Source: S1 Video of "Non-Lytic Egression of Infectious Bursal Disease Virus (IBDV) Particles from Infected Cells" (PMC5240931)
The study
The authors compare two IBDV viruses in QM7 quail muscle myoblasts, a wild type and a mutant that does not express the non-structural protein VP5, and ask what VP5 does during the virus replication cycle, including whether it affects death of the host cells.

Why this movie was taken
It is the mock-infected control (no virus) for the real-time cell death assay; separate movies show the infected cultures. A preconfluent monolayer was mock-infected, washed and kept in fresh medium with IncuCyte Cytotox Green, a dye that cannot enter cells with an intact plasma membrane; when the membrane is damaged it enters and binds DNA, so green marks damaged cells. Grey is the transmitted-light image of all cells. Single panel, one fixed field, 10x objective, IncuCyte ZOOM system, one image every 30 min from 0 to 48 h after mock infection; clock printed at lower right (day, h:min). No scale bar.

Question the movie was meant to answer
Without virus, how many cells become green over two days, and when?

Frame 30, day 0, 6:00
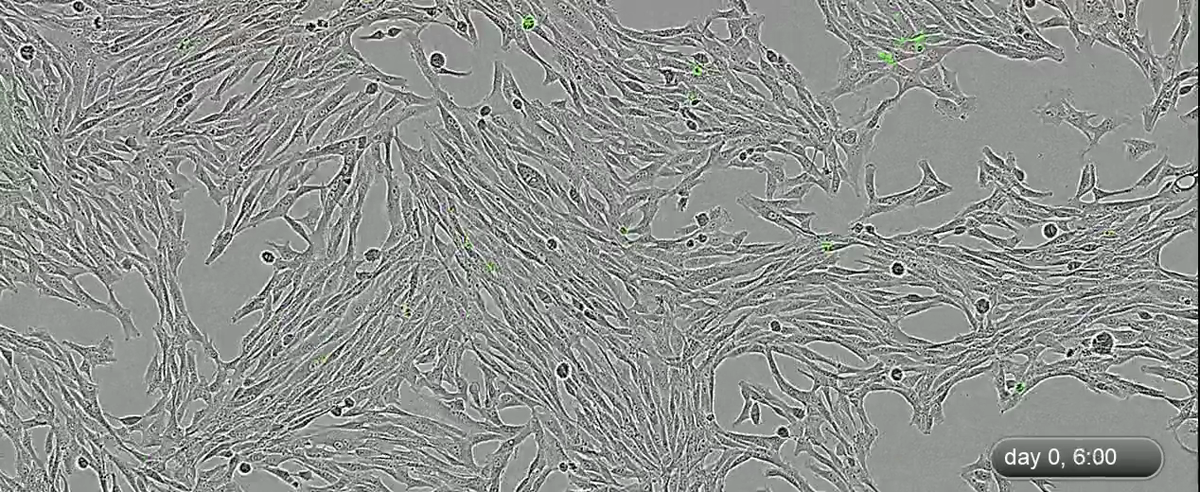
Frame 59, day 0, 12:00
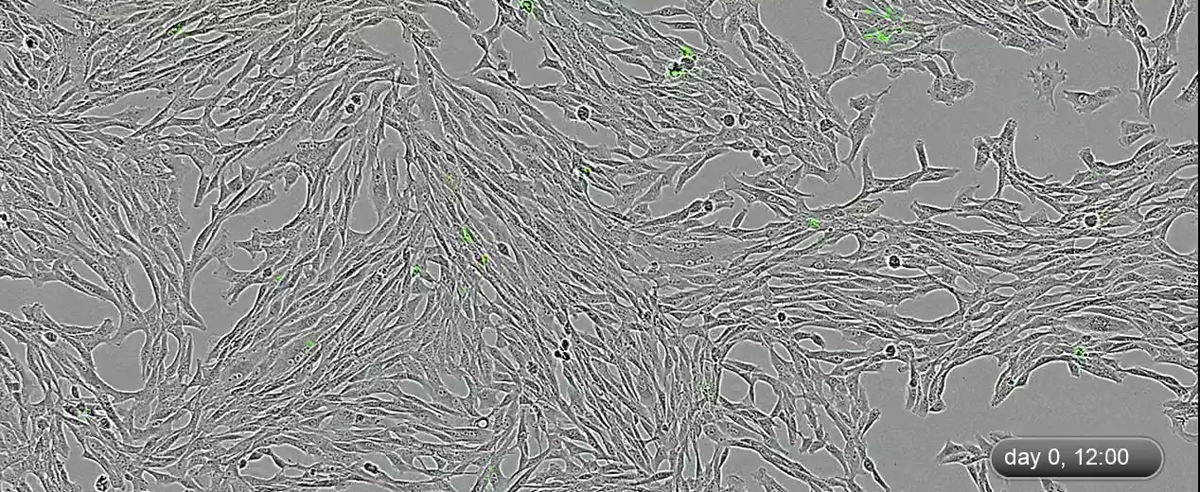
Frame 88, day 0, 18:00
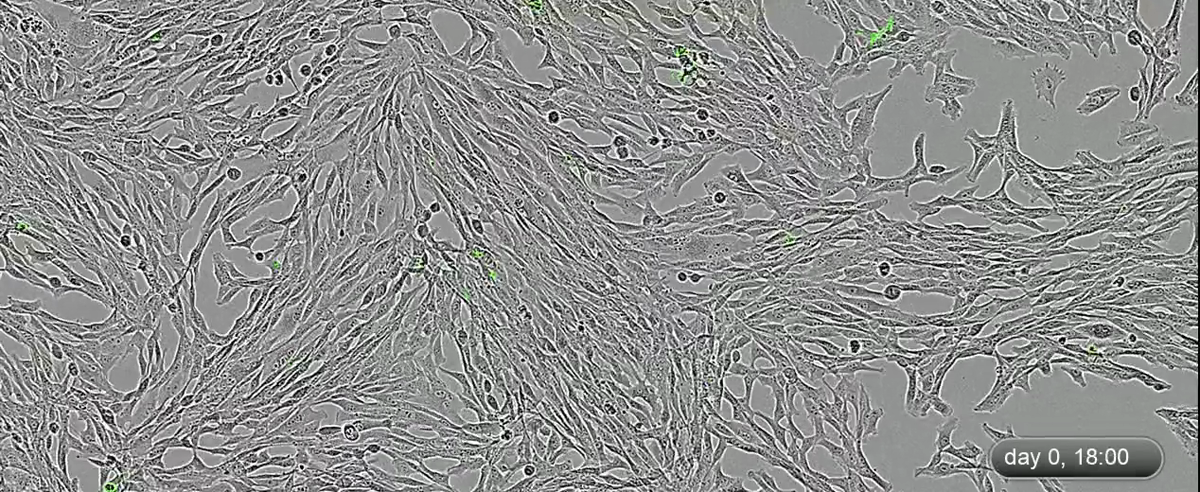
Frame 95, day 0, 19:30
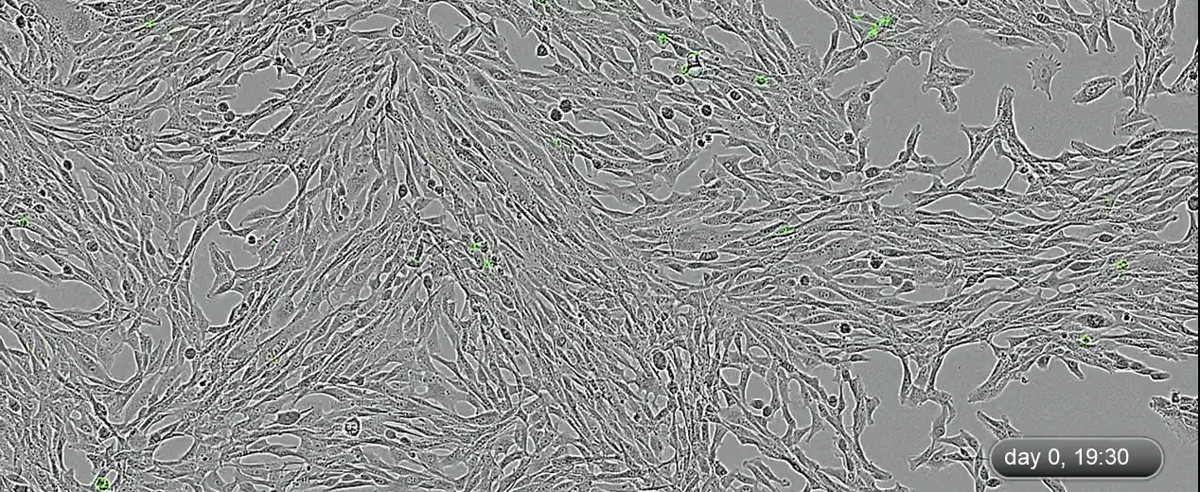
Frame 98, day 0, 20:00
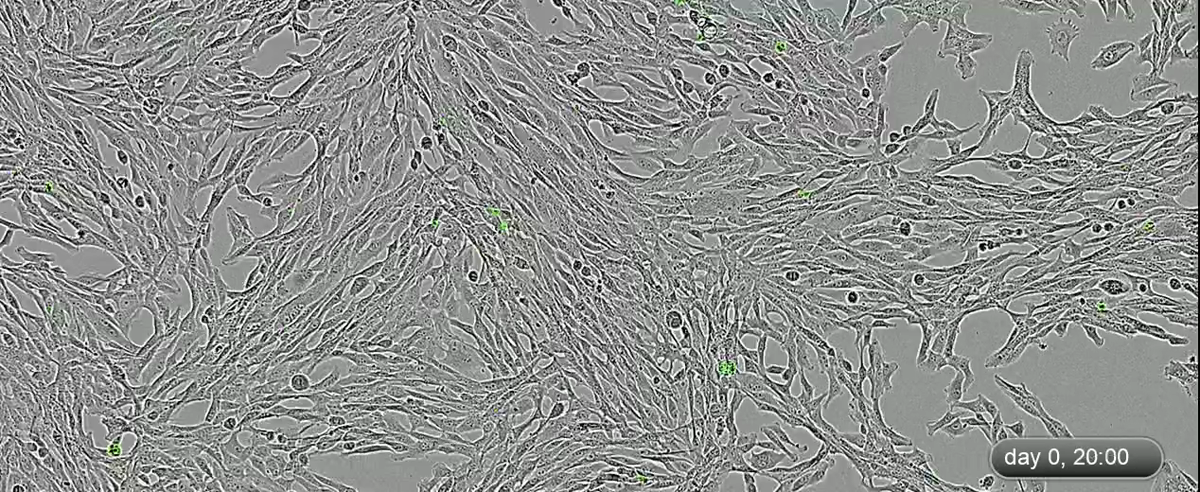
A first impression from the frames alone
A giant myoblast rounds and reflattens repeatedly for nearly two days without visible cleavage, then stays round, grainy and dye-negative. Seen: the cell is a big sphere at 2:30-8:00, a broad spindle with a coarse centre from about 12:00 to 19:30, and round again on day 1 at 2:30-4:00. It is lengthened at 10:00, then round and filled with many dark grains of similar size from about 11:30 to the end, excluding the dye throughout. Established: cells that leave mitosis without cytokinesis become tetraploid or higher and can re-enter mitosis, often leaving micronuclei. Inference: this may be one polyploid cell in successive failed mitoses, with the grains being micronuclei or scattered chromatin. Slow dye-negative dying is the main alternative, and identity across field shifts is probable rather than proven.

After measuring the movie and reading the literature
Giant cell rounds, flattens, then stays round, undivided
In an uninfected quail muscle culture, one very large cell out of seven large rounded cells followed stayed round for at least four and a half hours, flattened with no sign of dividing into a cell with a speckled centre, and over the next day and a half shrank back into a speckled ball that still kept the death dye out.

What cannot be tested comes first: there is no DNA or membrane label, and the start of the first rounding is out of view. That the cell was in mitosis, is polyploid, or carries chromatin in its grains is inference.

What is seen is a single very large cell, traceable in all 93 half-hourly images from 2 to 48 h. It is a bright-edged sphere until about 6.5 h, a pear or spindle by 7-9.5 h, and flat with a speckled centre at 10-17 h. It then narrows, stays an oval with pointed ends for about twelve hours, and rounds slowly at 35-38 h into a stalked grainy ball. This is one round-to-flat episode and one slow terminal rounding, not repeated cycles. The grains are present from 10-11 h. No cleavage is seen, although a neighbour's division is plain in the same crop. Green in the cell stays at background (at most 3.9 grey levels; 14-65 in the remnant beside it).

How usual is this? Among the eight top-ranked large round cells of the mock movie, seven formed a bright sphere. Only the target, 1 of 7, flattened with no lobing. Three split into pieces or daughters, two broke up, and one became lobed at 21.5 h and then flat with a similar grainy centre. That last cell supports grains after an incomplete division. A further large cell speaks for the rival: with no sphere in the previous 12 h, it collapsed at about 34 h into a grainy, vacuolated ball that stayed dye-negative. The final ball therefore need not be mitotic.

In the other movies, 1 of 3 large spheres followed in the wild-type infection repeats the order of events: round with bars at 1-18 h, flat, grainy, green at 26 h. None of nine tracks in the mutant movie did so, over a shorter time. Infection confounds both.

The best reading is one long or abortive mitosis followed by exit without division and long survival (0.55); a stressed, vacuolated giant cell is the main rival (0.35). Successive failed mitoses are unlikely (0.05): a neighbouring giant entering apparent mitosis lost its visible nuclei and became a smooth sphere within about an hour, and the target's later compaction did not look like that. Texture measurement did not separate the phases, so this rests on viewing.

Fig 4 and the text give only population dye counts. Undivided mitotic exit with multi-day survival is established in human cells (PMC4562906). What remains new is one probable, unlabelled quail example.

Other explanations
(1) Stressed or senescent giant cell with vacuoles, lysosomes or engulfed debris, rounding without mitosis. FOR: r1 in the same field ends as a grainy, bright-vacuoled, dye-negative ball without an earlier sphere (1 of 1 such cell followed); grains never resolved as nuclei; dead neighbours alongside. AGAINST: bars in the first sphere; r8 and WT sequences. 0.35 for the whole history; for the terminal ball alone it is the more likely account (about 0.6). (2) Repeated failed mitoses as first proposed: 0.05. The second giant shows what entry looks like here: nuclei lost by 39.5 h, smooth sphere at 40-40.5 h, break-up at 43-44 h, green beside it at 44.5 h; the target's later compaction took hours and kept its grains. (3) Different cells or a missed division: continuous half-hourly track against it, but a furrow forming and regressing within 30 min cannot be excluded (it would still be failed division); 0.05. (4) Video artefact: duplicated frames and field shift do not create these shapes; negligible.

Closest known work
Nearest opened: PMC4562906 (passages): prolonged mitotic arrest and slippage in Ras-expressing human fibroblasts gives highly multinucleated cells that often survive several days. Same: long rounding, no division, long survival. Differs: oncogene-induced, nuclei labelled, this type seen only in induced cells. PMC9957731 (passages): two restitution endomitoses of about 4.25 and 7.5 h with micronuclei in a giant cancer cell; labelled and repeated, unlike here. PMC13672370 (passages): slippage gives irregular nuclei; induced cells and megakaryocytes. PMC9520339 (passages): slippage and prolonged survival under mitotic drugs. PMC6721694 (passages): slippage, cytokinesis failure and multipolar division of polyploid cells after heat; matches the multi-part splits seen in other mock cells. PMC13147676 (listing only): spontaneous genome doubling in untreated mouse fibroblasts. Left as new: only that one uninfected QM7 cell probably does this; searches for QM7 or avian examples found none.

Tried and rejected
First round-cell detector: too many false hits. A slower version returned no output. A stricter one gave 233 mock tracks of 3 or more images, still many false, so only the nine top-ranked tracks were judged by eye; the census is therefore not exhaustive and favours bright-edged cells. Halo-radius profile usable only while the cell is round. Fine-texture SD does not separate phases (24-37 in the target; 25-41 in the second giant, which looked smoother by eye): this measurement went against using texture as proof. Duration alone does not prove an abnormal mitosis: ordinary-sized mock cells can also stay round for at least 5.5 h. First registration wrapped by 420 px at the early field move; affects only times before 2 h.

